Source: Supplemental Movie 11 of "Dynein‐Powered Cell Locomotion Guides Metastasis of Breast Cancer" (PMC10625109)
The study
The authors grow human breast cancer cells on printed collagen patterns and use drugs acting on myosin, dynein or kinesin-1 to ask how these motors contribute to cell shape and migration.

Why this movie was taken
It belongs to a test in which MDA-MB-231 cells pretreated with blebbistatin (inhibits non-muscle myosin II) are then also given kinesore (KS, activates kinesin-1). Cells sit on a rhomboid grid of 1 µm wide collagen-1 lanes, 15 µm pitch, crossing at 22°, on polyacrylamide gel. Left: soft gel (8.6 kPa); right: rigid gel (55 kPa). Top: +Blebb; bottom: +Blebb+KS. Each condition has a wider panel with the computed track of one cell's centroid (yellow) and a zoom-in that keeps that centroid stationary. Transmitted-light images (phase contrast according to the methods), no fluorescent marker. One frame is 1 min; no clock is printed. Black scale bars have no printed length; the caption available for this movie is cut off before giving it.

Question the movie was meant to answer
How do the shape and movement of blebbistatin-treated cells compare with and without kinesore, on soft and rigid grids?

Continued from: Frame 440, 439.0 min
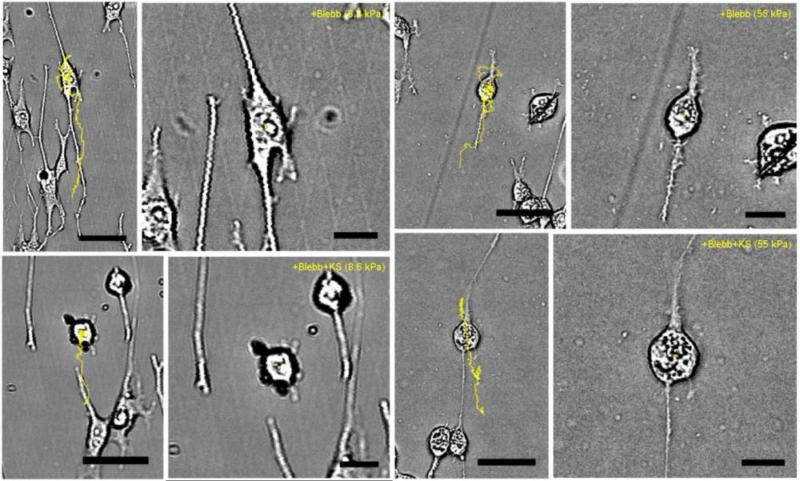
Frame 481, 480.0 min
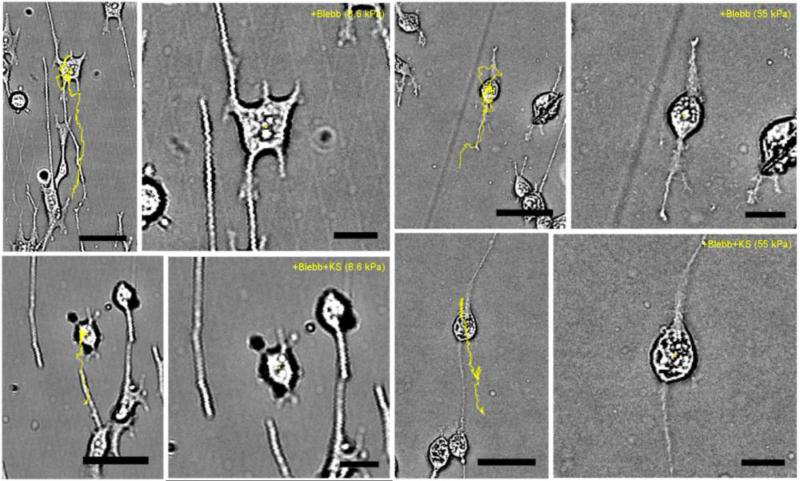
The blebbistatin-only cell on soft gel switches poles again. A finger sprouts beside its long tail by 446 min and broadens while the forked flank arm on the opposite side withdraws by about 466 min, so the grip I thought was reinforcing the leading end was transient. The body then shifts modestly toward the tail side, widening across lanes with three fingers and concave edges between them, probably from actin-driven extension against residual tension. A rear finger regrows by 480 min, renewing the competition. A neighbour rounds up by about 460 min, leaving beaded strands; pre-mitotic rounding or detachment could explain this.

On rigid gel, the blebbistatin-only cell barely moves while its rear process forks and widens, favouring active protrusion over retraction fibres.

With kinesore on soft gel, the compact cell extends short, partly forked spikes but stays nearly in place, while a nearby process lengthens; one dark clump now stands off from its edge, as adhering foreign material would. On rigid gel, the body edges forward and tapers into its front process as its rear tether fades and thins, so ovoid rounding was not a lasting loss of polarity.

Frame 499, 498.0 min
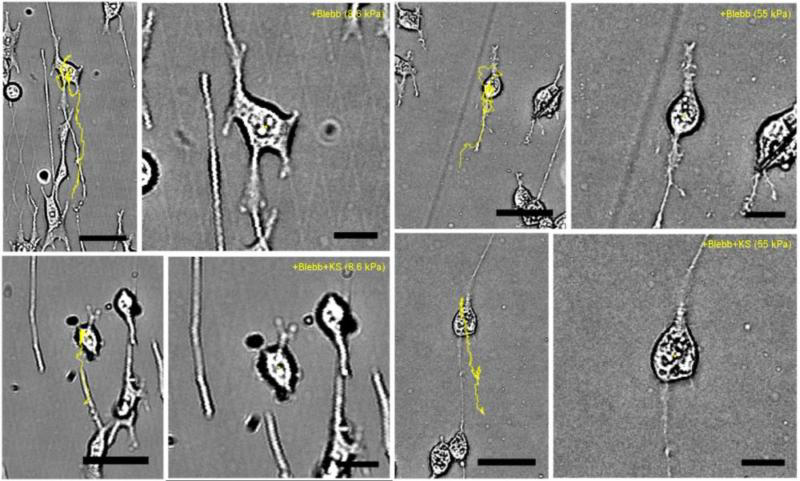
The blebbistatin-only cell on soft gel loses the grips on the side it had just favoured. Two of its three fingers there persist until 487 min, then collapse by 489 min, and the edge between them bulges smoothly before becoming a slanted, concave border with a sharp corner by 498 min. Such speed fits adhesion failure followed by elastic recoil, with re-gripping at the corner. On the opposite process, a small flare spreads into a pale, tapering lamella and the body shifts slightly that way, probably as local actin assembly exploits the lost resistance.

On rigid gel, the blebbistatin-only cell moves little. Its front process thins and turns spiky while the opposite process lengthens and keeps side branches, so neither pole dominates.

With kinesore on soft gel, the compact cell keeps and slightly lengthens the short forked process it already had, without forward translocation: protrusion alone does not move the body. On rigid gel, the body inches forward as its rear flattens and sprouts a small corner spike, while its rear tether becomes beaded, suggesting rear grips still resist.

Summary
MDA-MB-231 cells extend processes along collagen lanes, probably by actin assembly, while adhesions at several tips compete for the body. Blebbistatin weakens contractility, yet processes still retract and bodies still move, with residual myosin, elastic recoil and microtubule motors as candidate forces. The blebbistatin-only cell on soft gel became a forked, tailed spindle and advanced, with one long pause at about 113–160 min, until about 278 min, when it was nearly three wide-bar lengths from its start. It then slid back as its front fork failed, and traded front and rear from there on. Its rigid-gel counterpart reached its farthest point near 222 min, backed up until about 368 min, then recovered part of the ground. With kinesore on soft gel, the cell moved mainly at 58–113 min, at times almost as fast as the blebbistatin-only cell, reached about one bar length by 242 min, released its neighbour link at 357–363 min and stayed compact. Dark clumps drifted in from about 155 min and stuck to it; its dark "bulges" are these clumps, not blebs. With kinesore on rigid gel, the cell lost most side processes, slipped back slightly at 155–260 min, then crept steadily forward. The centroid-locked view hides such slow drift.

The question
Partly answered. On soft gel, the blebbistatin-only cell stays angular and branched and ends about 2.6 wide-bar lengths from its start; the kinesore cell ends compact with few processes, about 1 bar length away. On rigid gel, the blebbistatin-only cell moves fast, then wanders, ending about 1.3 bar lengths away; the kinesore cell is slower but straighter and ends slightly farther, about 1.5. Total path is roughly halved with kinesore on both gels (about 2 against 4–5 bar lengths), so slower movement and fewer lateral processes go with kinesore, but not a uniform loss of net displacement. These comparisons assume the unprinted wide bars are equal. One tracked cell per condition, no untreated baseline, unequal neighbour contacts, still-extended kinesore-treated neighbours and clumps sticking to the soft-gel kinesore cell prevent attributing the differences to kinesin-1. Blebbistatin itself can form insoluble aggregates above 10 µM (PMC4886532), so the clumps might be drug; what they are is not known.

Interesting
First, the blebbistatin-only cells turn rears into fronts (about 280–368 min on soft gel, turning again near 370 min). On soft gel the body slid back before the tail broadened, so losing a front grip may start the switch and rear protrusion sustain it. Weak myosin may fail to stabilise a rear. The switching is clear; the cause is uncertain. Imaging Rac activity, adhesions and the centrosome, with blebbistatin washout, would test it.

Second, processes collapse within minutes despite blebbistatin (192–196, 487–489 min), often after stretching. Stored elastic tension could drive this without much myosin. I am moderately confident about recoil, less about its source. Laser-cutting processes while imaging adhesions, with dynein inhibited or myosin II depleted, would separate the possibilities.

Third, the rigid-gel kinesore cell creeps fairly straight while keeping a thin rear tether, beaded by 498 min. Fewer side grips may favour persistence, and beading may reflect membrane tension or microtubule loss inside the tether. Both ideas are speculative. Tracking many isolated cells with labelled microtubules and membrane, with and without kinesin-1 knockdown, would test them.

